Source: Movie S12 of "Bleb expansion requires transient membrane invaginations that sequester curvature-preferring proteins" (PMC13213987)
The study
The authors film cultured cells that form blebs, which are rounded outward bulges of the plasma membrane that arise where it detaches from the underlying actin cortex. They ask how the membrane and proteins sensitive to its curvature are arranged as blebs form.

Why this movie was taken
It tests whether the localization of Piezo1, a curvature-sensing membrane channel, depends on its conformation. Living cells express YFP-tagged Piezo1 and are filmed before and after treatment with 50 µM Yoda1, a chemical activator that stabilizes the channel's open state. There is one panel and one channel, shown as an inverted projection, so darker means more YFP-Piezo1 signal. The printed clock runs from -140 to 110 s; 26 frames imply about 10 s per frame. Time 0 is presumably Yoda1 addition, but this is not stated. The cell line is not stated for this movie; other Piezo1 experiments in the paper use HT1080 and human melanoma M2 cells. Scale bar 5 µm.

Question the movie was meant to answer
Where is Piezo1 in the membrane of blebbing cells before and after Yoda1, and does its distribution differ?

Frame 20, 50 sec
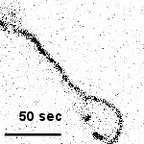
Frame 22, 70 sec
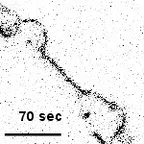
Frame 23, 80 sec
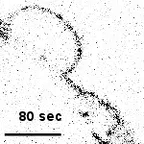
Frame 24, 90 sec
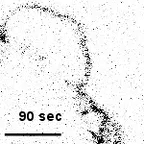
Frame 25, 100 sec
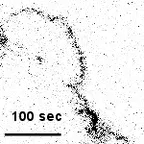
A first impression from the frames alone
Yoda1-exposed bleb differs more at its nearly emptied base than on its outer membrane. Seen: the dense edge line present at 60 s leaves almost no line across the base at 80-90 s, only a faint cluster, while the outer membrane stays outlined but thins as it inflates. The first pre-drug bleb, similarly large, kept a strong base line. Inference: the conformational effect may be release from base invaginations or old cortex, with dilution then lowering outer density. An alternative needs exclusion: in a projection, a base line could be unblebbed cell edge at another height, so an empty base might only mean that this bleb spans the imaged depth. The neighbouring post-drug bleb kept strong base clusters, which argues against complete release.

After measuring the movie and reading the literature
Piezo1 leaves one drug-treated bleb's base
In one of three bulges filmed after the Piezo1 activator Yoda1, almost all Piezo1 signal left the base and sat on the bulging membrane, but the other two kept signal at their bases, so the movie does not show that the drug empties the base.

The missing evidence comes first. This movie cannot show that Yoda1 empties a bleb base: it has one cell, no vehicle arm, no membrane dye or FBP17, and no z-stack. Whole-base loss occurs in 1 of 3 post-drug blebs, 0 of 3 pre-drug blebs and 0 of 5 untreated blebs in S10 and S11, a difference chance could easily give.

A bleb forms when membrane lifts off its cortex. The paper proposes that Piezo1, which prefers inward curvature, is held in invaginations at the bleb base and that Yoda1, which flattens it, lets it onto the bleb.

For the one bleb, the first reader saw correctly. The cell edge over its footprint carries about 950 units at 60 s; the base then carries 121 and 110, against 336-542 in the pre-drug bleb. Moving, jittering or widening the traces does not rescue it. The blebs were not similarly large, but at similar area, both shrinking, the post-drug bleb has 2.2 times the dome and 0.3 times the base signal. Thinning at 80-90 s is within error; brightening on shrinkage fits dilution.

Much speaks against a drug rule. The neighbouring post-drug bleb keeps 0.58-0.85 of its dome density at the base, and a corner bleb has base/dome 2.5-3.9. Pre-drug ratios fall to 0.80. Total signal is roughly conserved both before and after drug, and dome/edge overlaps, 0.33-0.44 before and 0.40-0.48 after. Untreated bases have local gaps in 2 of 4 S10 blebs and in S11, and the dye line in S1 fades. Invaginations are patchy across the base in 3D, so one section may miss them. S10 domes refill late without drug. In favour, larger untreated blebs have more invaginations (Fig. 5A-B), so size alone predicts the opposite.

Seen: Piezo1 leaves this base within 20 s and the outer membrane carries it. Inferred: carriage with the membrane, because published diffusion is too slow. Untested: any drug cause.

The paper already reports more surface Piezo1 and lower relative SBI enrichment after Yoda1 and prints this bleb in Fig. 4E, but Fig. 4F measures only the surface. The nearest other paper, PMC9719557, shows Yoda1-driven entry into filopodia. What remains new is a number for one bleb, and a test worth running.

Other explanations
1. Ordinary bleb-to-bleb or within-base variation (about 35% as main cause of the empty base). For: 2 of 3 post-drug blebs keep the base. Local Piezo1 gaps in 2 of 4 untreated S10 blebs (minimum/median 0.08, 0.01-0.02) and in the S11 bleb at 280-292 s in Piezo1 (65-132) and PD-L1 (33-46). S1 dye base/dome falls 1.02 to 0.17. Against: 0 of 5 untreated blebs lost the whole base. S11 Piezo1 ratio is 2.5-3.6; S10 is 8.9-62 when expanded, but 0.9 and 1.9 later in the cycle (frames 11, 14). By 309 s the S11 gap fills (PD-L1 ratio 1.42).

2. Imaged depth or projection (about 25%, overlaps 1). For: SBIs are patchy across the base disc in 3D (Fig. 2D-E; Fig. 1D), so a thin section can miss them; "inverted projections" without a z range found. Against: the base stays low for 4 frames. Cannot be run without z-stacks.

3. Bleb age (about 10% here). S10 untreated domes rise 73 to 490 and 22 to 359 in 10 s. Against: S12's base is still low when shrinking. A confound for any before/after dome comparison.

4. Bleaching, display, focus, tracing or saturation (under 5%): excluded as far as checks allow.

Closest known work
Nearest opened paper other than the source: PMC9719557 (passages read). Same: Yoda1 lets Piezo1 enter outward protrusions, Ca2+-independently. Differs: filopodia, >5 min, no bleb-base measurement in the passages read. 
PMC13213987 (source, opened): already states the surface gain and the lower relative SBI enrichment. Left as new: only numbers for base loss in 1 of 3 post-drug blebs.
PMC9016622 (passages): Yoda1 suppresses thrombin-induced blebbing in MDA-MB-231; Piezo1 seen in blebs; no base-to-dome sorting in the passages read.
PMC12712055 and PMC12820997: search openings only, not opened; no claim rests on them.

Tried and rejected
Needed tests. Run: empty-region controls; trace jitter, band width, parallel shifts, saturation: base loss in this bleb survives. Similar-area comparison: survives, two blebs only. Other post-drug blebs: against a drug rule, 2 of 3. Untreated blebs: 0 of 5 whole-base loss, but partial gaps. Signal budget: conserved before and after drug, so not diagnostic. Dome/edge ratio: pre- and post-drug overlap, so my earlier "behaves like PD-L1" point is demoted. Not runnable: vehicle control, dye, FBP17, z-stack, more cells. Rejected: "similarly large", complete emptying, diffusive release, resolved thinning at 80-90 s.

